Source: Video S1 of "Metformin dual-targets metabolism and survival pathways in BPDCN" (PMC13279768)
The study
The authors treat human BPDCN cell lines and patient-derived cells with metformin, an antidiabetic drug, and test its effects on growth, survival, signalling and metabolism.

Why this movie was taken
It accompanies the live-imaging assays of proliferation, cell death and apoptosis. It opens with a text card of authors, then a panel grid of CAL-1 cells (a human BPDCN line). Columns are metformin at 0, 1, 2, 5, 10, 25 and 50 mM. Rows are phase contrast; Cytotox Red, a dye that labels cells with damaged membranes (dead cells); and a green caspase-3/7 dye that labels apoptotic cells. The 1 mM caspase position is blank in the last frame. Imaging was in an IncuCyte S3 at 10X, every 2 h for up to 48 h; the grid is labelled 24 h, but whether this is the clip length or a time point is unclear. Scale bars in the matching figures are 200 µm; those in the movie are not legible.

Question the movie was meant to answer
Do cell growth and clumping, membrane damage and caspase-3/7 signal differ between metformin concentrations over time, and how?

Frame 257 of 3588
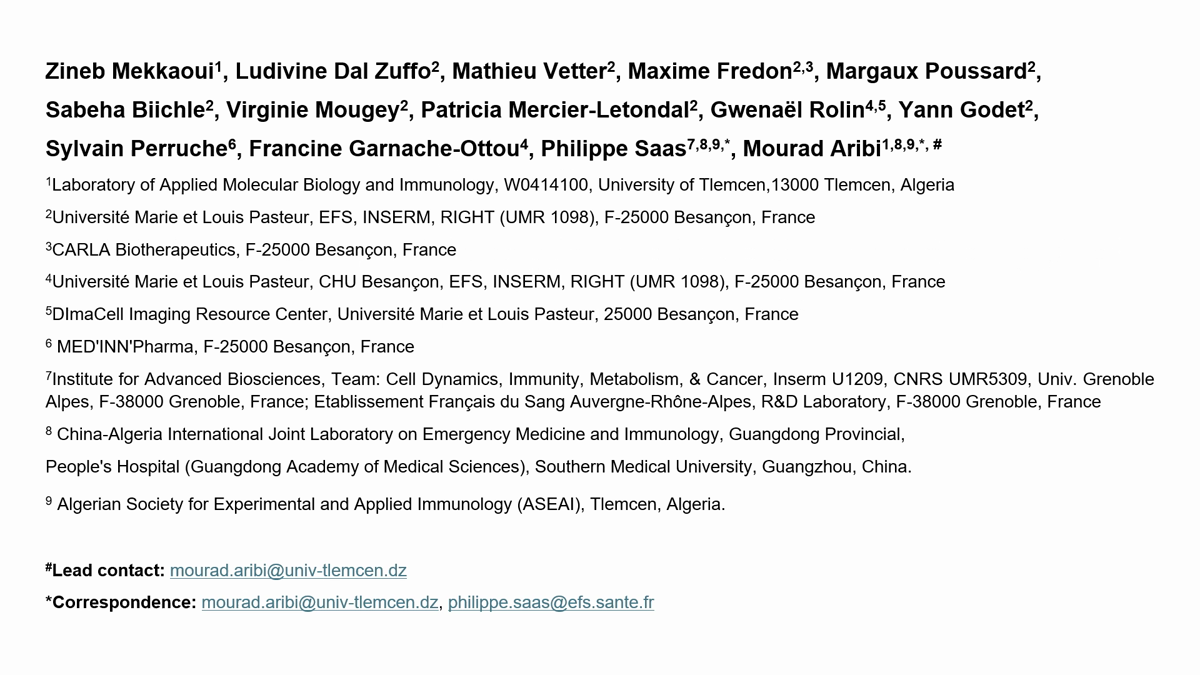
CAL-1 cells are a human line from BPDCN, a leukaemia of the plasmacytoid dendritic cell lineage. They grow in suspension, and a healthy culture would be expected to divide and gather into clumps, so clump growth can hint at proliferation, although cell adhesion and settling also shape it.

In other cells, metformin enters through organic cation transporters and restrains mitochondrial complex I. ATP supply then falls, AMPK is often activated, and mTORC1-driven growth slows. Cells can compensate with glycolysis; if that fails, they may stop dividing or die. The 1 to 50 mM series lies far above the micromolar levels typical of patient plasma, so the highest doses may add nonspecific stress.

The three readouts separate these outcomes. Phase contrast follows growth and clumping, the caspase-3/7 dye reports executioner caspase activity, and Cytotox Red enters cells once the plasma membrane fails. Caspase signal preceding Cytotox Red would suggest apoptosis followed by secondary membrane rupture; Cytotox Red without caspase signal would suggest another route, or a caspase phase missed between 2 h scans.

The state of the cells is still unknown: this opening card carries only authors and affiliations, so it provides no baseline for density, clumping or death.

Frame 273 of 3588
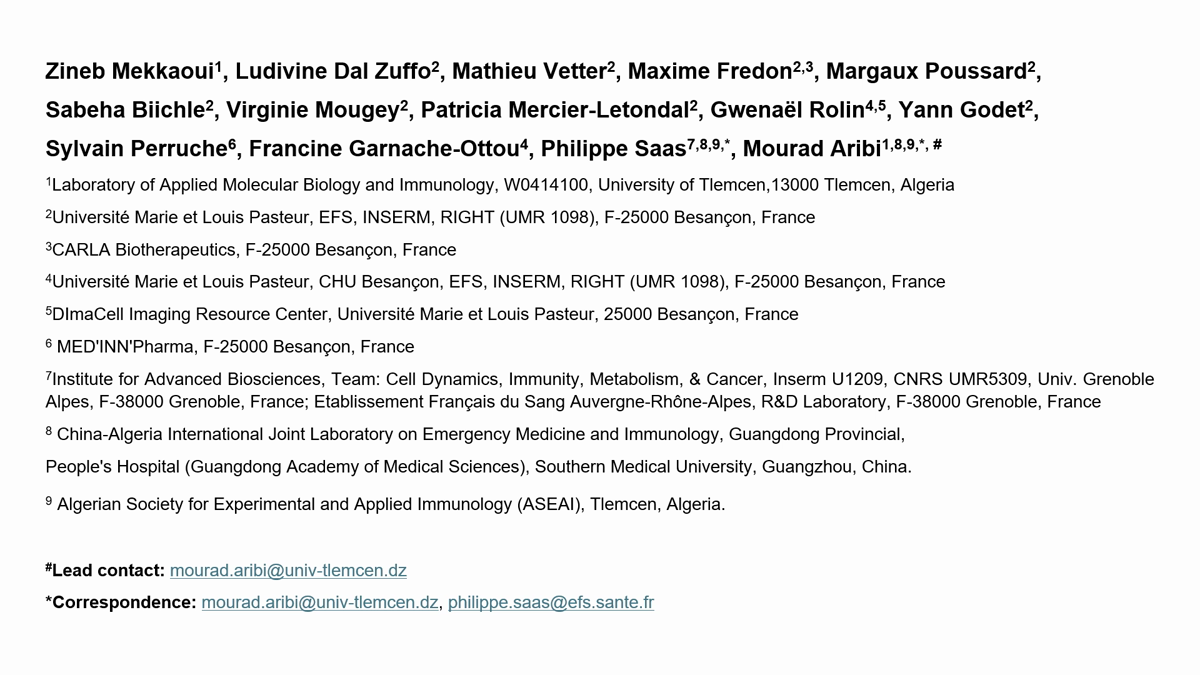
The CAL-1 cells are still out of view: the movie remains on its author card, so this interval says nothing about their growth, clumping, membrane integrity or caspase-3/7 activity at any metformin dose. The lack of change is not evidence of a stable culture, because no culture has been imaged yet and no experimental time can be assigned to these frames.

When the cells appear, the untreated wells will be the reference. Any suspension culture carries some spontaneously dying cells, so a metformin effect would have to show as a dose-related departure from that background in the two death dyes, or as clumps that fail to enlarge as they do without drug.

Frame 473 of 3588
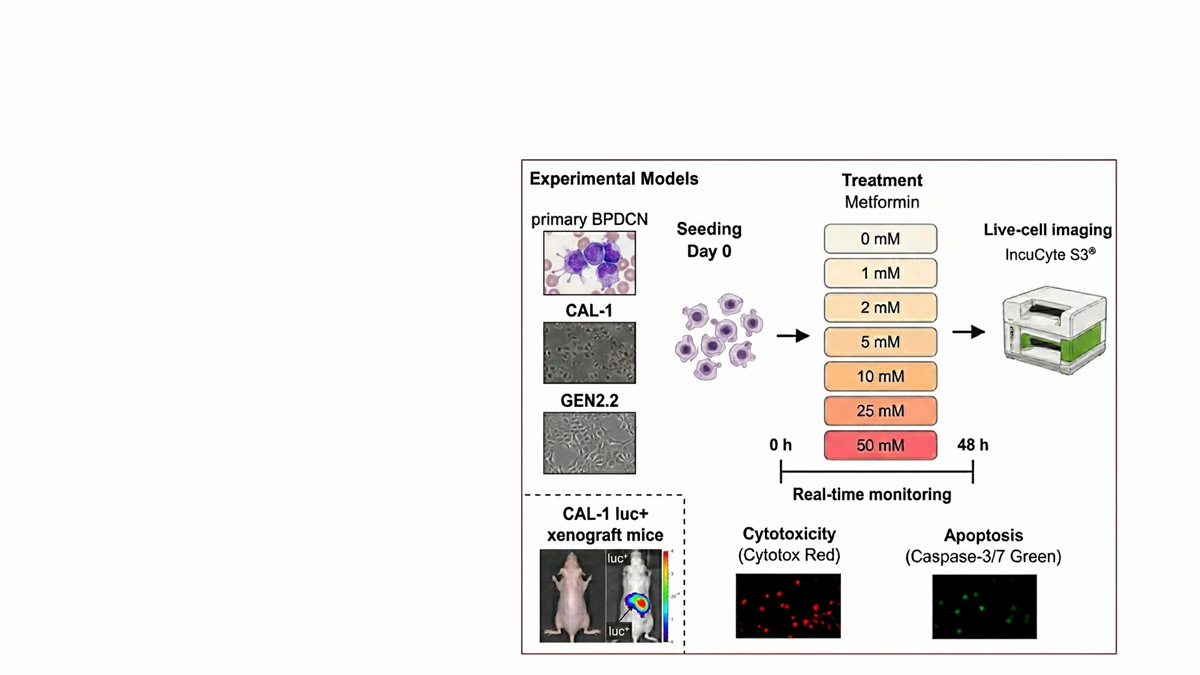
The movie still shows no living CAL-1 response. It has moved to a schematic of the experiment, so its example images of Cytotox Red and caspase-3/7 positive cells say nothing about dose or timing.

The scheme shows cells seeded on day 0, exposed to 0 to 50 mM metformin and followed from 0 to 48 h. That is probably time for only one or two divisions, so blocked proliferation would appear as a modest shortfall in cell number, while energy failure severe enough to kill could show in the death dyes.

The CAL-1 thumbnail shows mostly separate cells, some apparently elongated, so large clumps should not be assumed at the start. The GEN2.2 thumbnail contains many spindle-shaped cells; that line is commonly grown on stromal feeder cells, which may explain them. The luciferase-expressing CAL-1 xenografts belong to a separate in vivo test, where tumour burden is read as light emission.

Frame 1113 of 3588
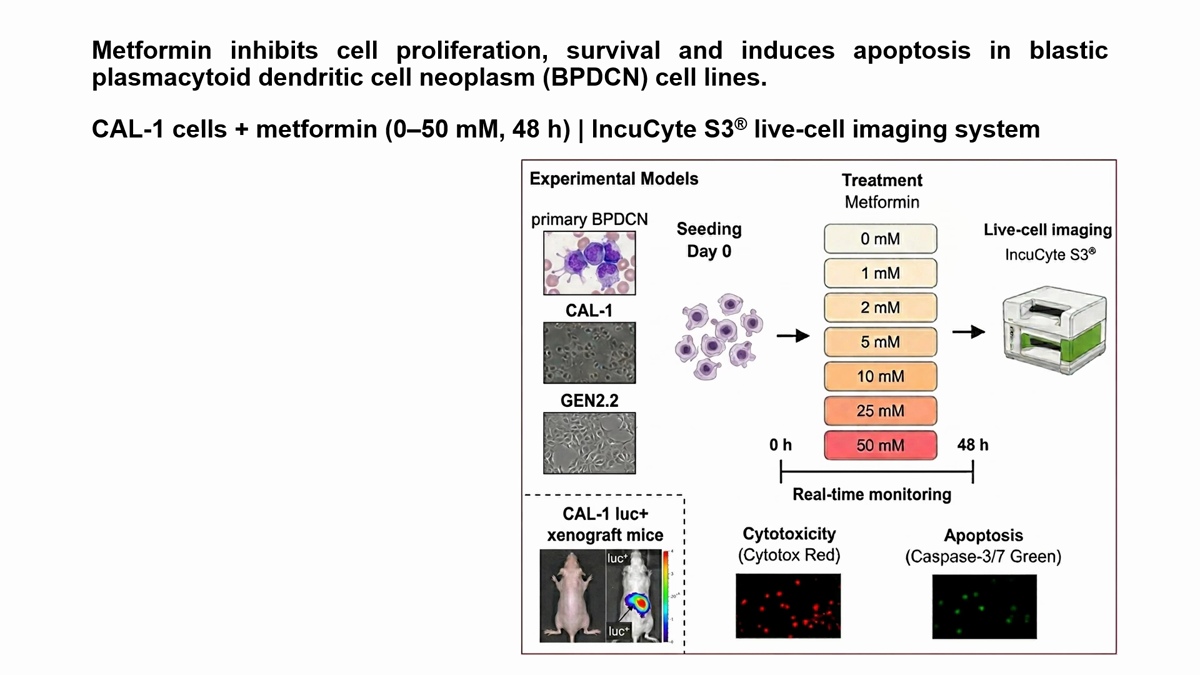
The CAL-1 cells still show no response here, because only a title has been added above the schematic. It states the authors' conclusion, that metformin inhibits proliferation and survival and induces apoptosis, and gives 0–50 mM and 48 h for CAL-1. That is a claim to test against the wells, not something this movie has yet shown.

The three effects can separate. A CAL-1 population short of ATP or with reduced mTORC1 signalling could stop dividing while its membranes stay intact and its caspases silent. Apoptosis would require executioner caspases to be activated, often after mitochondria release cytochrome c. Because that apoptosome step needs ATP or dATP, very severe energy loss could push cells toward membrane rupture with little caspase signal. Caspase-3/7 signal therefore need not rise steadily with dose, even if Cytotox Red does.

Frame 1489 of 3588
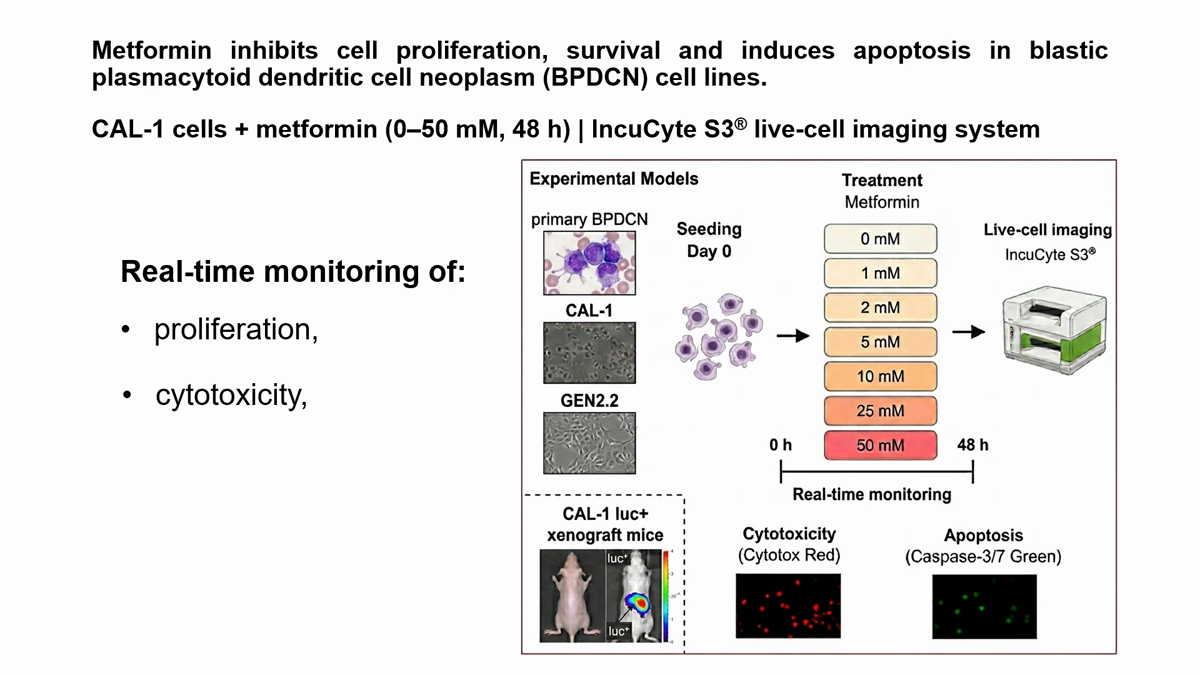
The CAL-1 cells still show no response, since the slide has only added proliferation and cytotoxicity to its list of what is monitored, so growth and death at each dose remain untested.

These two outcomes are linked in the cells. The size of a CAL-1 population reflects divisions minus losses, so a sparse treated well could mean slowed cycling, cell death or both, and phase contrast alone cannot easily separate them. Cytotox Red helps because it binds DNA once the membrane fails, and dead cells usually keep that signal until they break up. It is therefore closer to a running tally of deaths than a rate. A well where metformin stops division early also has fewer cells left to die, so its dye-positive count could understate toxicity unless judged against the cells present.

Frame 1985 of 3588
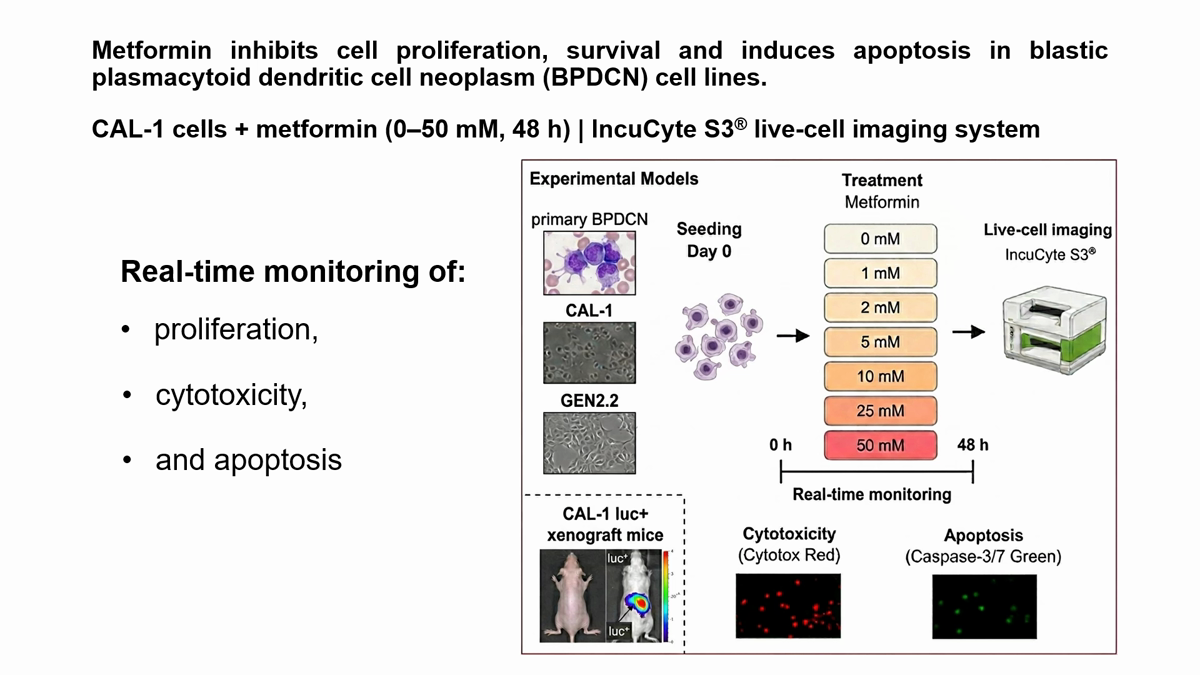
The CAL-1 cells still show no response to metformin; the slide has only completed its list with apoptosis, so whether any dose activates executioner caspases remains untested.

Caspase-3/7 dyes of this type usually carry a DEVD peptide that keeps a DNA-binding dye inactive. The substrate enters living cells, and active caspase-3 or -7 cuts it, freeing the dye to label the nucleus. The signal therefore marks cells that have reached the execution phase, but does not show what triggered it. Because the freed dye stays on DNA, a labelled cell may no longer have active caspase, and the signal can fade as the nucleus breaks up. In other cells, the same caspases cleave ROCK1 and nuclear proteins, causing blebbing and shrinkage. Shrunken, fragmented cells in phase contrast would thus support apoptosis in the wells, whereas swollen cells with Cytotox Red alone would point elsewhere.

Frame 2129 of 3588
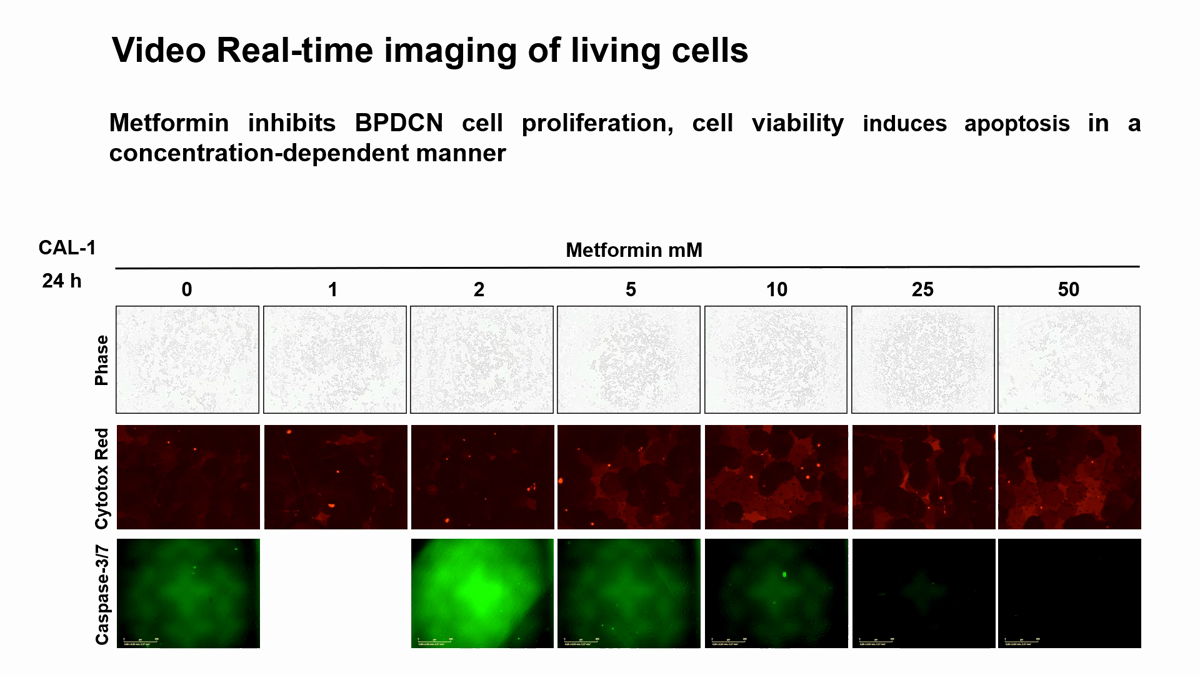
The CAL-1 cells are now in view and mostly intact at every metformin dose: only scattered cells in each well hold Cytotox Red, including the untreated one, and very few carry discrete caspase-3/7 signal, the clearest at 10 mM. This looks like the spontaneous death expected of a suspension culture, or a drug response still too early to show. The cells lie dispersed or in small groups, without large clumps. They are sparsest at 0 and 50 mM, so low density is not itself a drug effect here and probably reflects uneven seeding or settling. The untreated well therefore begins with no advantage in cell cover over the treated ones.

The broad caspase-channel haze, strongest at 2 mM and almost absent at 25 and 50 mM, does not follow individual cells, so it is probably background rather than apoptosis. The Cytotox Red patches, small at 1 mM and extensive from 5 mM upward, likewise span areas far larger than cells and should not be counted as deaths. The 24 h label does not establish how long these cells have been exposed.

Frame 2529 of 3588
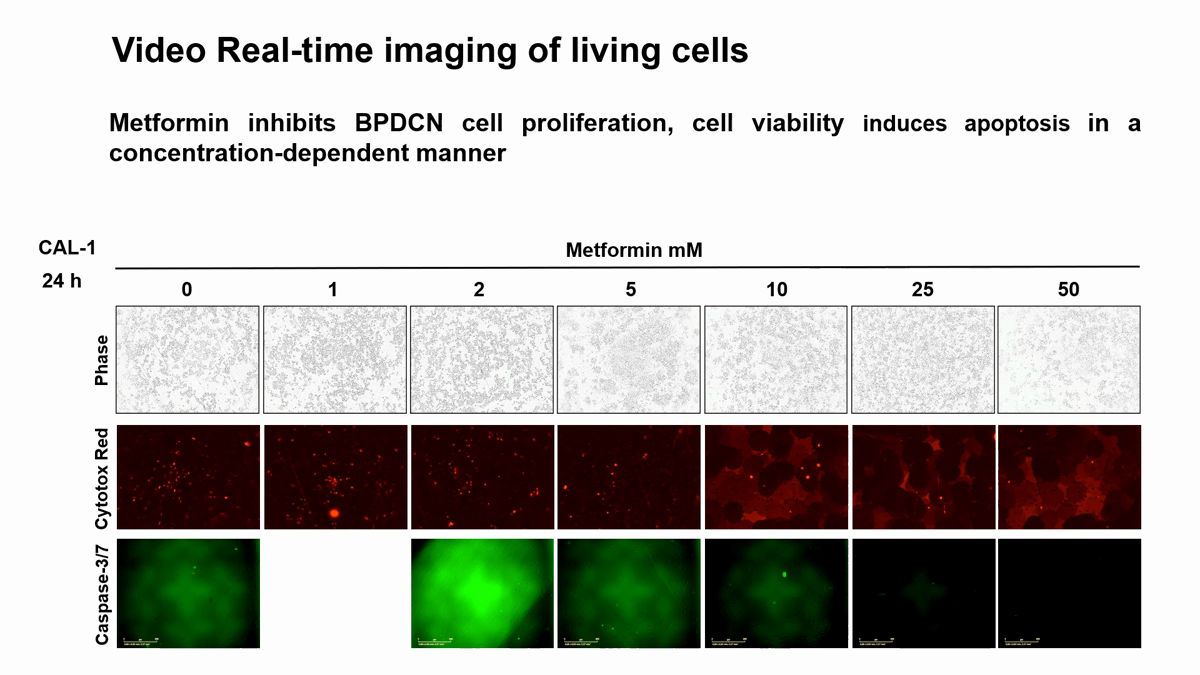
Untreated CAL-1 cells gather into clumps that fuse until one aggregate nearly fills the field, and metformin limits this step by step with dose. The panels start one after another from 0 to 50 mM, but each steps through a similar short series of images, so wells can be compared at the same place in their series. On that footing the 1 and 2 mM cells end in large but separate clumps, 5 mM cells in one central clump among small ones, 10 and 25 mM cells stay in small groups, and 50 mM cells stay sparse and grow paler. The untreated well began among the sparsest, so seeding does not explain its lead. This fits dose-dependent loss of growth or energy-dependent adhesion, although divisions are not counted. The return to dispersed cells at 0–2 mM restores the opening image of each clip; the clumps do not dissolve.

Cytotox Red-positive cells roughly double at 0–2 mM, to about sixty, then level off at 0 and 1 mM, a background of spontaneous death in growing cultures. The 5 mM haze vanishes without revealing many more positive cells, supporting its reading as background. The 10–50 mM Cytotox Red and all caspase-3/7 panels have not started.

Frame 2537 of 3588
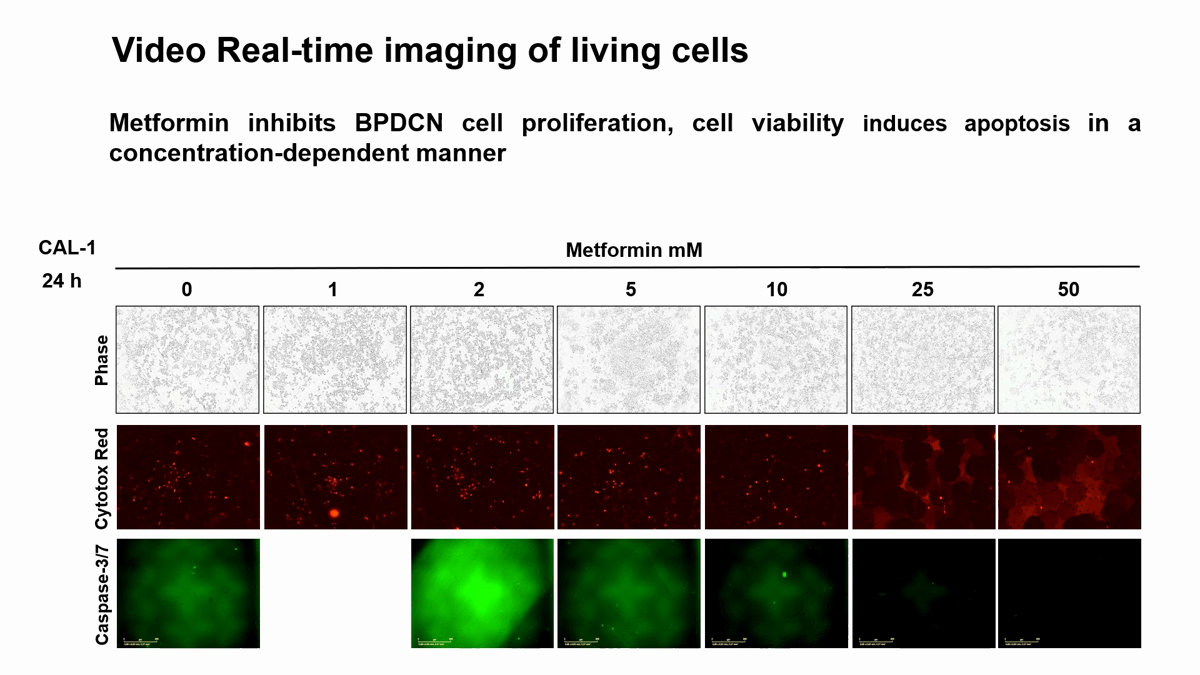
CAL-1 cells at 5 mM metformin roughly double their Cytotox Red-positive number, from about thirty to fifty-five, and 2 mM rises from about sixty to eighty. The dye usually stays bound to DNA, so this is a growing tally of deaths within largely intact populations. It is not yet a drug effect: untreated cells made the same rise, from about twenty-five to fifty-three, at the same place in their own clip.

At 10 mM, the broad haze disappears at once and about thirty positive cells stand out. That matches the number in every other well when its haze or opening image gave way, so some were probably masked before and membrane failure does not yet track dose. Haze lost in one step, with no matching field of labelled cells, is almost certainly background. Phase contrast cannot be used to judge the cells at this moment, because the 10 mM panel already shows its last image while its Cytotox Red series has only begun. The patches at 25 and 50 mM are probably the same background in clips not yet started. The caspase-3/7 panels are unchanged, leaving the death route unresolved.

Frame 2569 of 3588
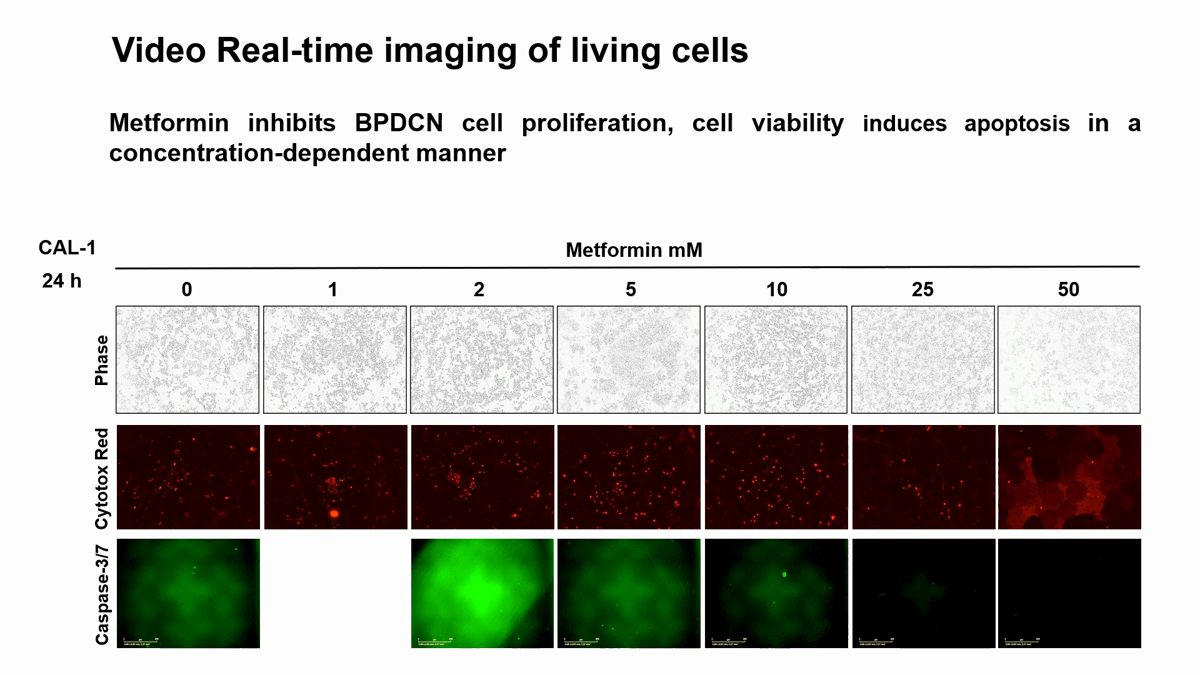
Many more CAL-1 cells lose membrane integrity at 10 mM metformin: Cytotox Red-positive cells roughly triple in one step, from about thirty to eighty-five, and 5 mM cells rise from about fifty-five to ninety. The haze had already gone, so these are probably new deaths. Both now exceed wells at lower doses at the same place in their clips: 0, 1, 2 and 5 mM cells had only about fifty-five when 10 mM cells have eighty-five, and untreated cells did not rise further when 5 mM cells did. This is the first dose-related departure from background death, and fits stress overtaking compensation at 5–10 mM, though ATP is not measured.

At 25 mM, the haze disappears and leaves about thirty positive cells, as at every lower dose when its Cytotox Red series began. The low count is therefore an early image, not resistance.

The 10 mM cells do not regroup: their phase-contrast panel returns to its opening image. The 50 mM cells reach the end of their series paler than they began and still without clumps. Ruptured cells losing contrast, cell loss or focus could each explain that. Caspase-3/7 panels stay unchanged, so apoptosis remains unproven.

